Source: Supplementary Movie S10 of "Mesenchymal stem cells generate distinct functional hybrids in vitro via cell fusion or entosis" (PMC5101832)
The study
The authors co-culture mouse mesenchymal stem cells (MSCs) with mouse embryonic stem cells (ESCs), sort cells carrying both fluorescent labels, and study how the two cell types interact and what becomes of the resulting cells.

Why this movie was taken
It follows living cells sorted as eGFP+/mRFP+/E-cadherin+, the gate the authors use for fused cells with two parental nuclei (heterokaryons). No drug or knockdown is described. H2B-eGFP (green) is the histone label of the MSC parent; H2B-mRFP (red) that of the ESC parent. Panels, left to right, appear to be: DIC with both colours overlaid, both colours merged, green alone, red alone. Images are stated as every 5 min; the printed clock (hh:mm) runs from 00:00 to 03:50. The file has 139 frames, more than a 5 min interval would give, so rely on the clock. No scale is given.

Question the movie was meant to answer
What happens over time to a sorted heterokaryon and its two sets of labelled nuclear material?

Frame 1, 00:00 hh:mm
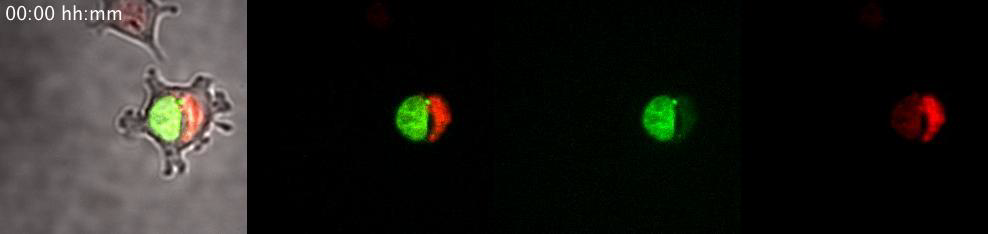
This sorted cell appears to hold two parental nuclei side by side inside one outline, as expected of an MSC–ESC heterokaryon. H2B is a core histone that sits in nucleosomes, so H2B-eGFP marks chromatin from the MSC parent and H2B-mRFP chromatin from the ESC parent, while E-cadherin on the surface is typical of ESCs. In known heterokaryons, fused membranes give a shared cytoplasm but the nuclear envelopes stay separate. The genomes can mix later, usually when the envelopes break down at mitosis, or one set can be lost. The movie asks which happens here.

At the start the chromatin sets are still distinct: a rounded, textured H2B-eGFP nucleus lies against a crescent of H2B-mRFP, with a dark cleft between them. Each also carries a weak signal of the other histone, which could mean that H2B made in common cytoplasm enters both nuclei, though out-of-focus light or channel bleed-through could look alike. A small eGFP-bright spot at the cleft may be a chromatin fragment. The cell extends short, knobbly protrusions, probably because it is reattaching after sorting. The crescent shape also fits one cell engulfed by, or pressed against, another, so fusion is not proven by this frame. A neighbour carries only faint mRFP.

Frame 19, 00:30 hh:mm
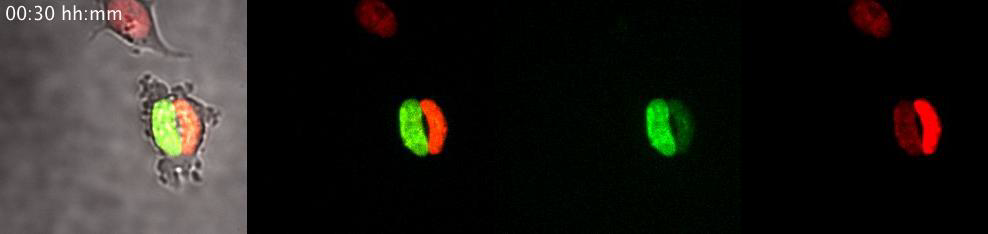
The two chromatin sets stay separate while their nuclei change shape together. Over about 25 minutes the rounded H2B-eGFP nucleus and its H2B-mRFP partner lengthen along the same axis, as the cell body stretches and sends protrusions from both ends. By 00:30 those protrusions have shortened into clustered, bleb-like knobs, yet the nuclei remain long. Cortical and cytoskeletal forces probably squeeze both nuclei. Smooth outlines and a dark, nucleolus-like hole in the eGFP nucleus indicate interphase, with no chromosome condensation.

The cleft closes, then reopens as a lens-shaped gap, so intervening cytoplasm or membrane still separates them. Each nucleus's weak second signal follows its own shape and spares the gap, making out-of-focus light a poorer explanation. Bleed-through is also unlikely: the ESC-derived nucleus holds about a third as much H2B-eGFP as its partner, while the neighbour, with roughly 40% of its H2B-mRFP, shows no eGFP above background. Histone exchange through shared cytoplasm, and therefore fusion, is now the better reading; engulfment would not provide it. The eGFP spot passes over the mRFP nucleus by 00:05, then fades, perhaps leaving focus.

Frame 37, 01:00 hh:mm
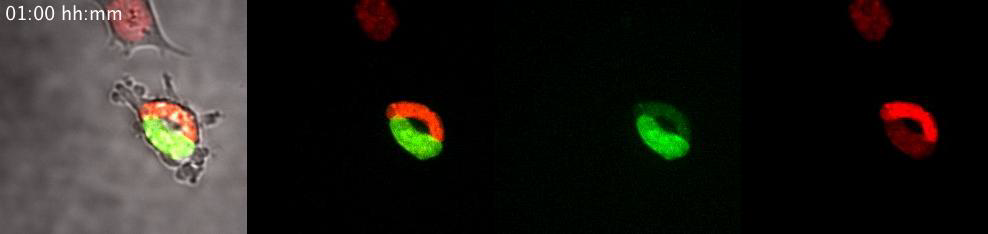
The two nuclei turn together as a unit while keeping their chromatin sets apart. The turn is large, roughly 55–75°, and steady: less than half of it happens by 00:45 and the rest by 01:00. The mRFP nucleus bends into a deeper crescent, and by 00:50 the eGFP nucleus is indented too, so both curve around one shared space and touch at their tips. That space may hold centrosomes and Golgi: in other cells, dynein pulling on microtubules can gather and rotate nuclei around such a centre, though a vacuole could also indent them. The neighbour does not turn, but the whole cell might have, since its knobby protrusions remodel too fast to serve as landmarks.

The nuclei round up as the cell becomes more compact, then lengthen again by 01:00 along the new cell axis, supporting shared mechanical forces. Mixed signal at the touching tips around 00:45–00:50 is probably overlap, because it does not spread. Each weak second signal shows no clear rise, and neither nucleus condenses for mitosis.

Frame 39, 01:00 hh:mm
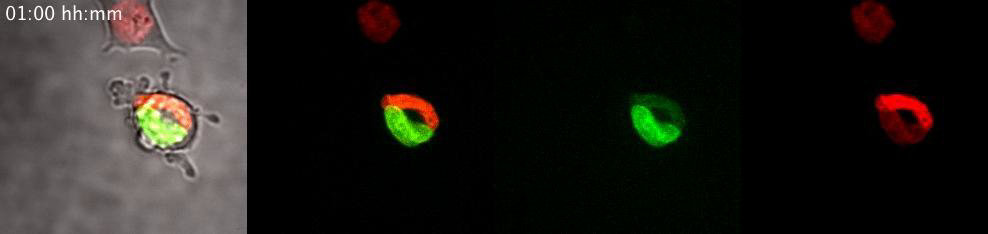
The cell becomes more compact within a single clock step, and its nuclei follow while both chromatin sets stay separate. The clustered protrusions at the eGFP end give way to a single knob-tipped stalk, and the cell body rounds. At the same time, the eGFP nucleus shortens and curves into a kidney shape around the still-open shared space. This close timing fits actomyosin tension reshaping compliant interphase nuclei, although tilting of the pair could also shorten their outlines.

The mRFP nucleus briefly loses its dimmer tip, then points it again toward the knobby protrusions. That reversible change suggests pulling or squeezing, or a shift in focus, rather than chromatin shedding. Mixed signal at the adjoining tips also comes and goes, supporting overlap over mixing. The unchanged clock leaves the exact speed unknown, but nuclear shape evidently responds within minutes.

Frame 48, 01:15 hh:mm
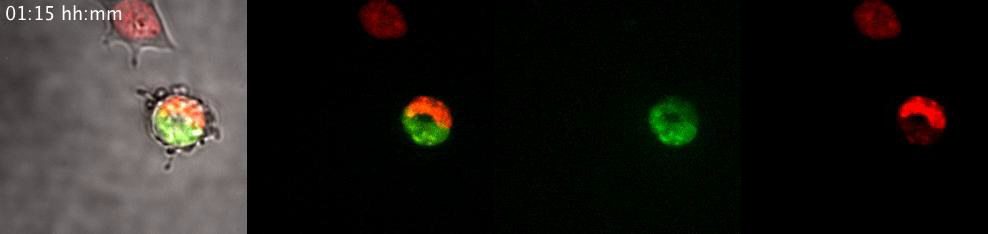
The cell rounds up and its two nuclei follow. By 01:10 the longer stalks have largely withdrawn into short knobs around a nearly circular body, and the nuclei close into a compact ring around the shared space. Their earlier rotation stops at about 01:05 and swings slightly back. Cortical actomyosin tension, or looser attachment, probably drives the rounding. In other cells rounding also precedes mitosis, but the chromatin gives only weak support for that here: it looks clumpy, with uneven edges, only at the end of the interval, and its fine texture rises little while the MSC-derived nucleus dims. A tilt or shift in focus could produce this, although the neighbour's nucleus stays much the same, so any change is local to this cell. No separate chromosomes are visible.

The two sets still occupy opposite arcs. H2B-eGFP becomes more even around the ring, mainly because the MSC-derived arc dims by about a third, whereas H2B-mRFP stays strongly one-sided. Wholesale chromatin mixing should even out both labels, so tilt, overlap or some histone exchange fits better.

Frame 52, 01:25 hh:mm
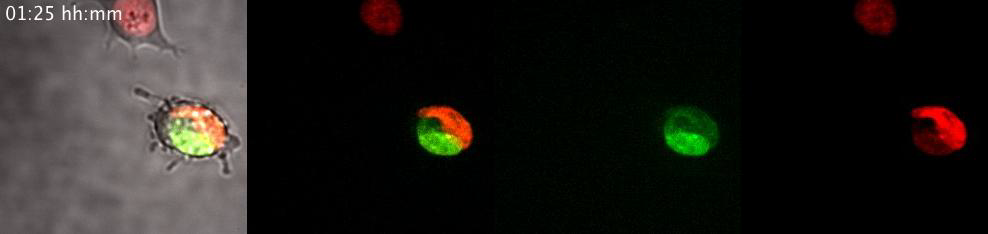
The cell leaves its rounded state and stretches again, and both nuclei return to an interphase-like form, so the mitotic entry suggested at 01:15 now looks unlikely. By 01:20 blebs and broader protrusions push out on the side away from the neighbour; the cell shifts that way by nearly half a nuclear-pair width, leaving a stalk behind. The pair lengthens along the same axis and regains smooth edges. Committed prophase would rarely reverse this fast, so a brief contraction, probably actomyosin-driven, with some tilt or defocus, better explains the rounding and clumpy chromatin.

H2B-eGFP is again clearly strongest in the MSC-derived nucleus, so its earlier evenness was not lasting histone exchange. The nuclei now press together along one flank, confining the shared space toward the other end. Mixed signal grows along that contact, but both territories keep their shape, which favours overlapping nuclei over nuclear fusion. The weak second signals persist, leaving limited exchange possible.

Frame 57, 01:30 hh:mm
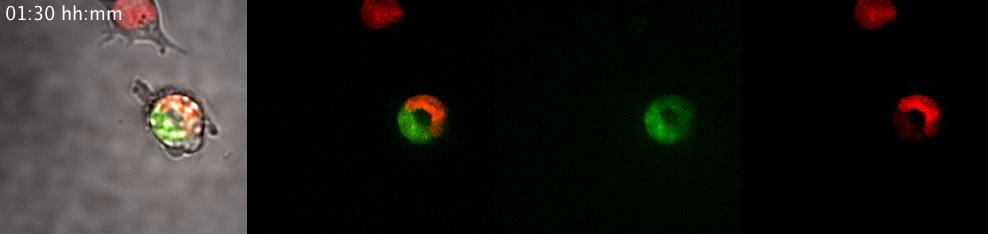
The cell contracts into a rounded form again, about 15 minutes after the last time, so it seems to alternate between stretching and rounding rather than entering mitosis. Its body draws back toward the stalk on the neighbour's side, reversing much of the earlier shift. Most thin protrusions shorten, and by 01:30 a broad bleb bulges from the opposite side. Cortical actomyosin probably drives this: tension pulls the body in, while pressure pushes membrane out where the cortex is weak. Loose attachment would make such swings easier.

The nuclei follow within minutes, going from a long pair to a compact ring around a rounder, more central space. That space keeps returning, so it is probably a lasting structure, such as a vacuole or centrosome–Golgi region. Mixed signal along the nuclear contact shrinks as the pair rearranges, further evidence for overlap over nuclear fusion. H2B-eGFP again dims and looks more even, but it fluctuates during the change, which fits tilt or focus better than histone loss. The two chromatin territories remain distinct.

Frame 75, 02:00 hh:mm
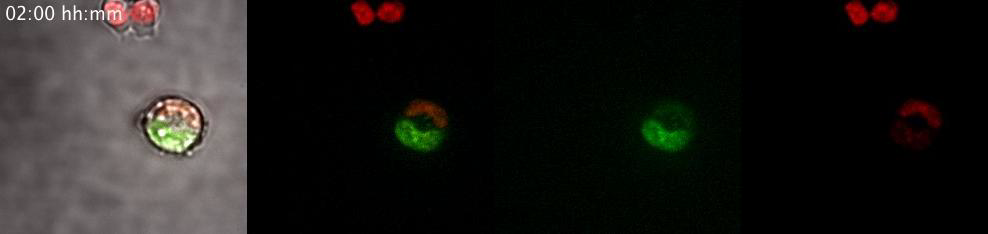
The neighbour divides while the heterokaryon stays in an interphase-like state. The neighbour, probably an unfused ESC because it shows H2B-mRFP without eGFP, rounds by 01:40. Its chromatin condenses into clumps by 01:45, lines up as a metaphase plate and splits into two parallel anaphase plates by 01:50, and forms two rounded daughter nuclei by 02:00. Clumps to anaphase within about five minutes is fast for a mouse cell; these are four images apart, so at the stated five minutes per image it would take about 20, a more usual time. Division here is possible, and H2B-mRFP shows clearly what mitotic condensation looks like. Even at its brightest this chromatin gives no H2B-eGFP signal, so the eGFP in the heterokaryon's ESC-derived nucleus is not bleed-through.

The heterokaryon's chromatin never looks like that: both nuclei remain smooth-edged crescents around the central space. The cell stays round rather than stretching again, so the alternation is not regular, and it loses its thin protrusions but not its blebs: single rounded blebs keep swelling and retracting at changing places until 02:00. Its cortex is therefore still contractile, perhaps with weaker adhesion; early preparation for mitosis remains possible. The mRFP nucleus dims late, probably through tilt or focus, since its shape persists. A dark cleft reopens at one tip, again favouring touching nuclei over fused ones.

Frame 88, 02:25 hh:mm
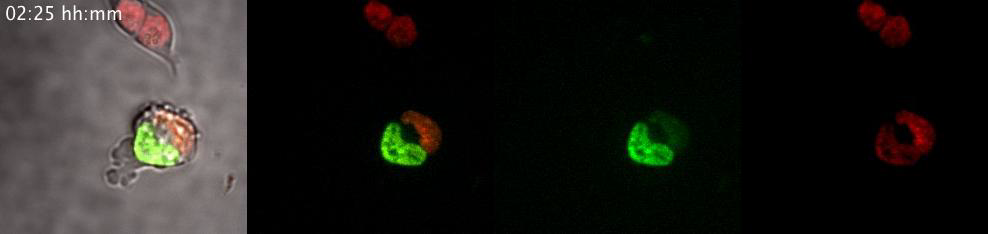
The heterokaryon is still in interphase. As the MSC-derived nucleus sharpens by 02:20, its H2B-eGFP outlines several dark, nucleolus-like holes within a smooth edge; nucleoli normally disassemble as cells enter mitosis, so prophase has not clearly begun, but a cell in G2 would look the same. The chromatin texture becomes coarser than at 02:00 while the neighbours' does not; better focus or early condensation could explain it.

The nuclear pair swings one way by roughly 70° between 02:00 and 02:15, mostly within ten minutes, then turns about halfway back by 02:25, although the whole round cell may have rolled. Blebs that earlier swelled around the whole edge gather beside the MSC-derived nucleus from about 02:15, forming a cluster by 02:25, probably where pressure lifts membrane from a locally weakened cortex.

H2B-mRFP becomes clearer in the MSC-derived nucleus and spares the same holes, as expected if ESC-made histone sits in its chromatin. But H2B-eGFP brightens there too and the two keep their proportion, so sharper focus, not growing exchange, explains the rise. The two nuclei still keep separate territories around the persistent space.

The neighbour's daughters stay together and respread with a tapering process, while their nuclei enlarge and dim, consistent with chromatin decondensing in early G1.

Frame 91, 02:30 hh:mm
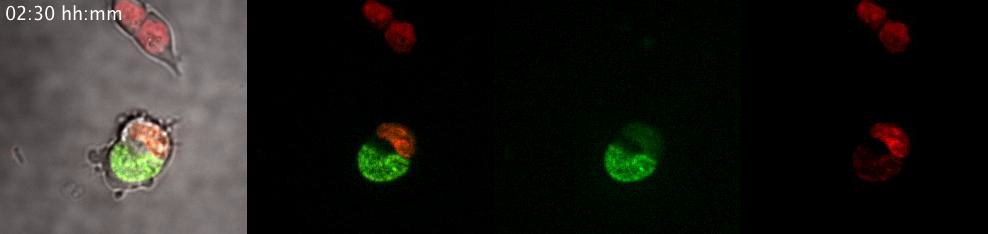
The heterokaryon shifts toward its bleb cluster, away from the neighbour, by about half a nuclear-pair width in roughly five minutes. The large blebs shrink to small knobs as the body advances into that side. This resembles bleb-driven movement, in which pressure pushes membrane forward and cytoplasm follows, but a loosely attached cell could also roll or drift.

The nuclei travel together and reshape: the MSC-derived nucleus goes from sharply bent to broader and rounder, with a shallower notch, while the ESC-derived crescent shortens by 02:30. The space between them narrows but persists. Relaxed local squeezing or a new viewing angle could explain this. The MSC-derived nucleus keeps a bright, smooth H2B-eGFP rim, as expected of interphase chromatin lining an intact envelope.

H2B-mRFP in the MSC-derived nucleus dims again with its H2B-eGFP, so the rise at 02:25 was probably focus or tilt rather than growing histone exchange. The remaining weak signal leaves limited exchange possible.

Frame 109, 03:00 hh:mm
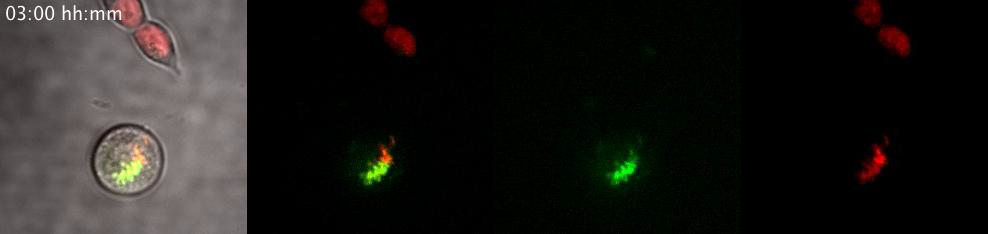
The heterokaryon enters mitosis, and both parental chromosome sets condense together. At 02:35 both nuclei are still separate, but H2B-eGFP shows coarse, prophase-like strands, and the blebs disappear as the cell becomes a smooth sphere; by 02:40 both sets are compact clumps of chromosomes. A shared cytoplasm carrying active CDK1 would explain this synchrony. Faint eGFP haze around the chromosomes suggests that envelope breakdown released unbound histone.

Still within 02:40 the two sets meet and join into one bent band, which straightens by 03:00 into a plate-like array, with an H2B-mRFP-rich piece trailing from one end. A common, unlabelled spindle probably aligns them, strong evidence for fusion over engulfment. The sets share the array but keep opposite ends, so envelope loss has not intermixed them. H2B-mRFP is now prominent on MSC-derived chromosomes, mainly because compaction concentrates both histones; it also rises modestly relative to eGFP, perhaps through further exchange or loss of some eGFP histone to the haze. Anaphase has not begun.

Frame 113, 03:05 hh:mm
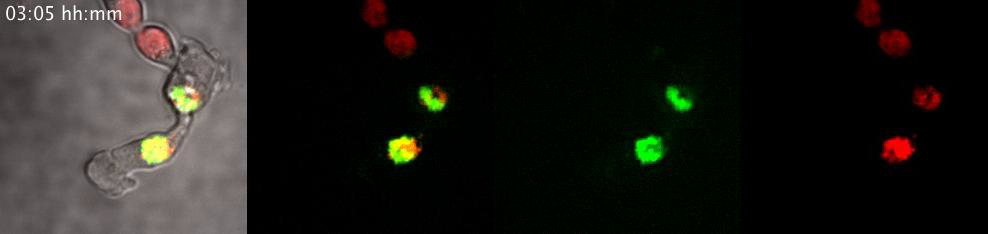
The heterokaryon divides, passing chromatin from both parents to each daughter: two sets once in separate nuclei now share one division. At 03:00 the plate still has an unaligned H2B-mRFP-rich piece. By early 03:05 the cell elongates and one curved anaphase set nears one pole; only eGFP haze marks the opposite side, where its sister is probably out of focus. Several mRFP-rich pieces lag between them, probably ESC-derived chromosomes or fragments poorly attached to the spindle, and these could be lost or form micronuclei.

Later at 03:05 two daughters are joined by a narrow neck, as in late cytokinesis, with large lobes extending away from it. Plate to neck within one clock step is too fast. Each printed time covers three images, so the stated interval of five minutes per image would make this about ten minutes, which suits a mammalian cell better.

The parental territories persist through anaphase, but overlap more in the daughter farther from the neighbours. That daughter's stronger H2B-mRFP may mean unequal inheritance, or simply better focus. A small mRFP-rich speck remains beside it, facing the neck.

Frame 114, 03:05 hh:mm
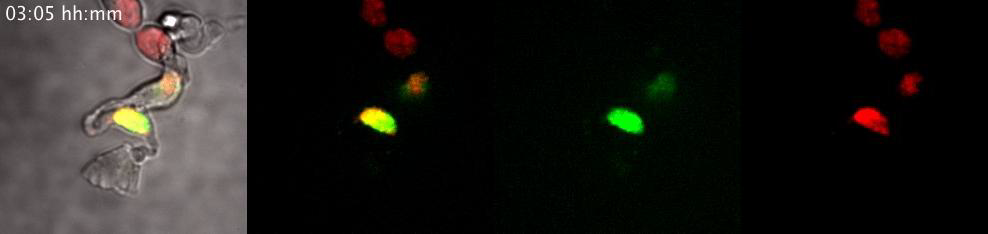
The daughters appear to leave mitosis and respread, and in the one farther from the neighbours both parental chromatin sets now seem to lie in a single nucleus. Its lumpy, late-mitotic mass has become a smooth, compact oval, as expected when an envelope reforms around chromosomes that shared one spindle. This would make it a hybrid nucleus (synkaryon) rather than two parental nuclei again. H2B-eGFP and H2B-mRFP overlap through much of it, but one end stays mRFP-rich and the other eGFP-rich, so intermixing is incomplete. Optical overlap or histone exchange could add to the shared signal.

The daughter nearer the neighbours stretches into a long, curved body. Its H2B-eGFP drops to a broad haze while H2B-mRFP remains more defined; tilt or defocus explains this better than sudden loss of MSC chromatin. A fan-like lamella beyond the bright nucleus suggests actin-driven respreading, although the cell boundaries overlap and abscission cannot be judged. The mRFP-rich speck facing the neck is no longer distinct, so its fate is unknown. The unchanged clock again probably understates elapsed time.

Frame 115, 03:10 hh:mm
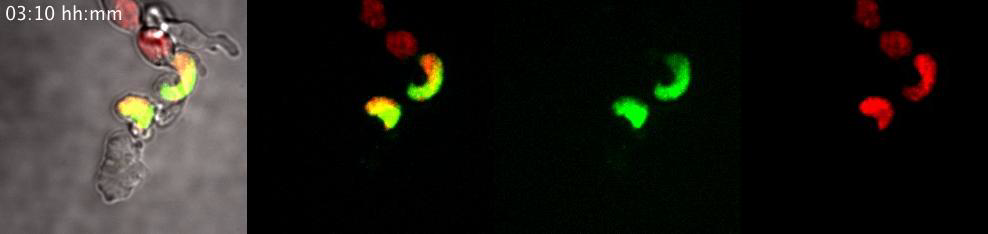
Both daughters now clearly carry chromatin from both parents, each in one continuous body with no visible cleft, so hybrid nuclei probably formed on both sides of the division. In the daughter nearer the neighbours, strong H2B-eGFP returns along a smooth crescent. This confirms that its earlier haze was defocus or tilt, and its ample H2B-mRFP weakens the suggestion of unequal inheritance.

The parental sets still occupy adjoining territories: each nucleus grades from an mRFP-rich end, through mixed signal, to an eGFP-rich end. Chromosomes probably kept their plate positions as one envelope closed around them, although two tightly touching nuclei could look similar. The farther nucleus bends from an oval into a kidney shape, while its fan-like lamella becomes a ruffled lobe. The nearer daughter draws in its long body, so respreading is uneven, and cell forces probably bend both soft nuclei. No separate mRFP-rich fragment is visible; the lagging pieces may have rejoined, or lie out of focus.

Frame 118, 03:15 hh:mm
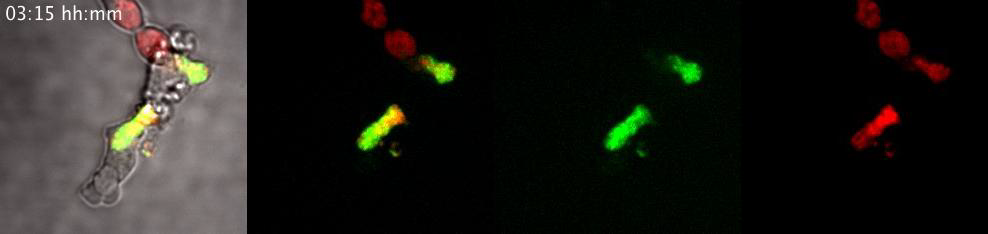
The daughter farther from the neighbours seems to squeeze its hybrid nucleus toward its respreading lobe. The eGFP-rich end leads, first drawing out as a thin tail, then widening as the rest follows, until by 03:15 the nucleus is a rod along the cell axis. The lobe meanwhile lengthens and rounds into blebs. Cortical contraction behind or cytoskeletal pulling ahead could drive this, and a newly rebuilt lamina would probably leave the nucleus soft. No cleft opens under this strain, supporting one nucleus, yet the mRFP-rich end stays at the rear, so the territories persist.

Beside it, a small chromatin body appears and resolves into a few specks, apparently in a knob at the cell edge. It may be a micronucleus from lagging chromosomes, so not all the stray chromatin rejoined. It carries both histones, so its parental origin is uncertain.

The nearer nucleus bends, then becomes smaller and mottled with weaker H2B-mRFP; tilt or defocus explains this better than chromatin loss.

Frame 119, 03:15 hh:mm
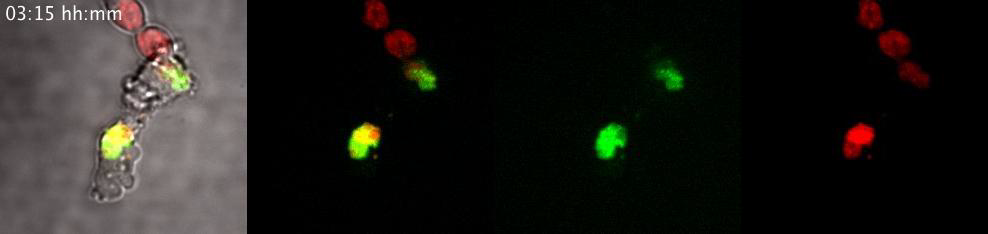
The farther daughter's hybrid nucleus recoils from a rod into a short, notched body as its rear catches up with its front. The cell body moves away from the division site, leaving only a thin, beaded strand toward its sister, perhaps a retraction fibre or the remains of the intercellular bridge. Contraction at the rear probably brought the nucleus forward, and once the squeezing eased, the soft nucleus shortened, although tilt could add to this. The lobe ahead wrinkles into smaller blebs.

The chromatin stays in one piece through this stretch and recoil, further support for a single nucleus. An mRFP-rich patch still sits at the rear and eGFP-rich chromatin in front, with broad overlap between, so deformation has not stirred the territories together. One small speck remains by the notch; the others may be out of focus or hidden against the nucleus, so the micronucleus remains plausible.

The nearer daughter bunches into a blebbed, ruffled body, and its nucleus loses its narrow waist. Both labels dim there, favouring defocus over selective chromatin loss.

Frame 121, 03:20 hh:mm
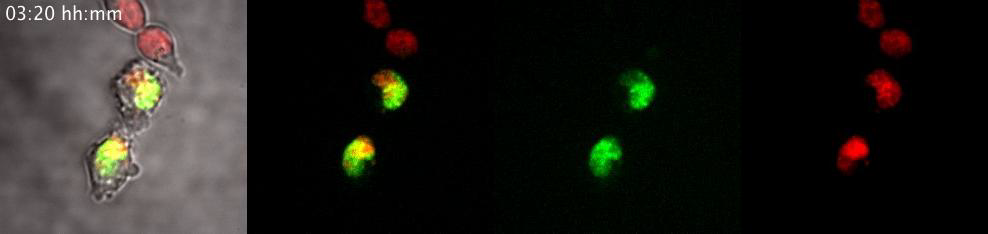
The daughter nearer the neighbours pulls away from them and rounds up beside its sister, perhaps because it contracts along the connecting strand or loses its hold on the neighbour, whose tapering process is now exposed. As it moves, H2B-eGFP recovers first and H2B-mRFP follows, confirming that the earlier dimming was focus or tilt rather than chromatin loss.

Its nucleus opens into a deeply notched crescent with an mRFP-rich lobe and a mixed, eGFP-rich body. H2B-mRFP runs through both without a cleft, which fits one hybrid nucleus, though the sharp bend still leaves two touching nuclei possible. The farther daughter keeps its notched nucleus while its leading lobe shortens. A small mRFP-rich patch within its eGFP-rich end suggests slight mixing of the territories, or overlap in depth.

The speck at its notch persists but fades. A second faint one, carrying both labels, sits in the strand between the daughters and ends beside the nearer nucleus; it may be lagging chromatin left near the bridge.

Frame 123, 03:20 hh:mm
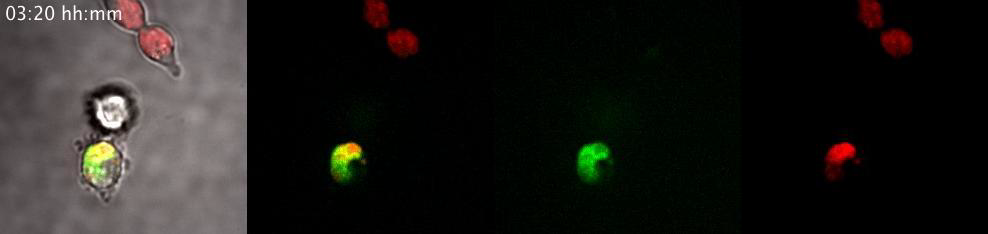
The daughter nearer the neighbours lets go of the neighbour and probably lifts off the substrate, which may also explain its earlier rounding. It first draws up into a granular, ruffled body, then becomes a sphere with a bright centre and dark rim, resting against its sister. Both histone labels vanish together, leaving only a faint eGFP haze that moves with the cell. That fits a nucleus carried out of the focal plane, not chromatin loss; cell death is possible, but no nuclear fragments are seen. Contraction on weak adhesions, perhaps with a pull from the strand to its sister, could detach it.

The farther daughter stays attached and rounds up as its blebs shrink to knobs. Its nucleus curls into a deeper C around a dark space, without a cleft between the mRFP-rich lobe and eGFP-rich arm. The small mRFP patch in that arm persists, so slight intermixing gains support. The speck by the notch also persists and travels with the nucleus, strengthening the micronucleus reading; the speck in the strand is no longer visible.

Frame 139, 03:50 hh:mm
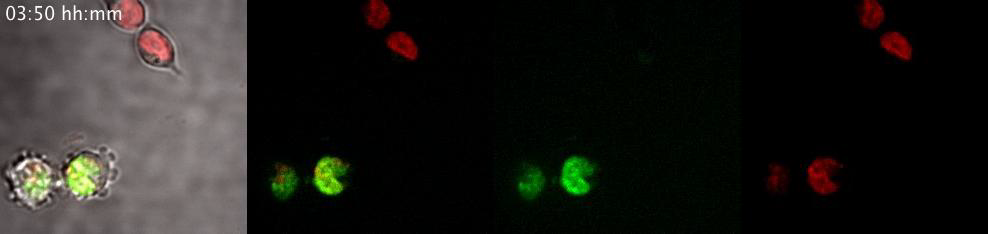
The detached daughter survives and settles beside its sister, still carrying chromatin from both parents. It swings around the sister, covered in blebs, passes over her at about 03:40, and by 03:50 its nucleus returns toward focus with both labels. This confirms that the signal lost at 03:20 was lifted out of focus and makes cell death unlikely. The two probably stay tethered or adherent, perhaps through E-cadherin.

The attached daughter's hybrid nucleus rounds and broadens, as expected when chromatin decondenses in early G1, but keeps its notch and shows no cleft. Its mRFP-rich lobe shrinks but remains visible until about 03:45; only at 03:50 are both histones mottled across the whole nucleus. Over the same period its H2B-mRFP falls by about a third while its H2B-eGFP and the neighbours' mRFP hold steady. So sudden, lasting blending is unlikely: the mRFP-rich end has probably turned partly out of the focal plane, with some local intermixing or histone exchange. In other cells, large chromatin domains move little in interphase except in very early G1 (PMC2903487). The sister still has a clear mRFP-rich end. Faint, mRFP-dominated material lies across the notch's mouth at 03:35–03:45, which could be the former speck decondensing or part of the nucleus below focus, leaving the micronucleus unresolved.

Overall, the heterokaryon most likely became two hybrid daughters through one shared mitosis.

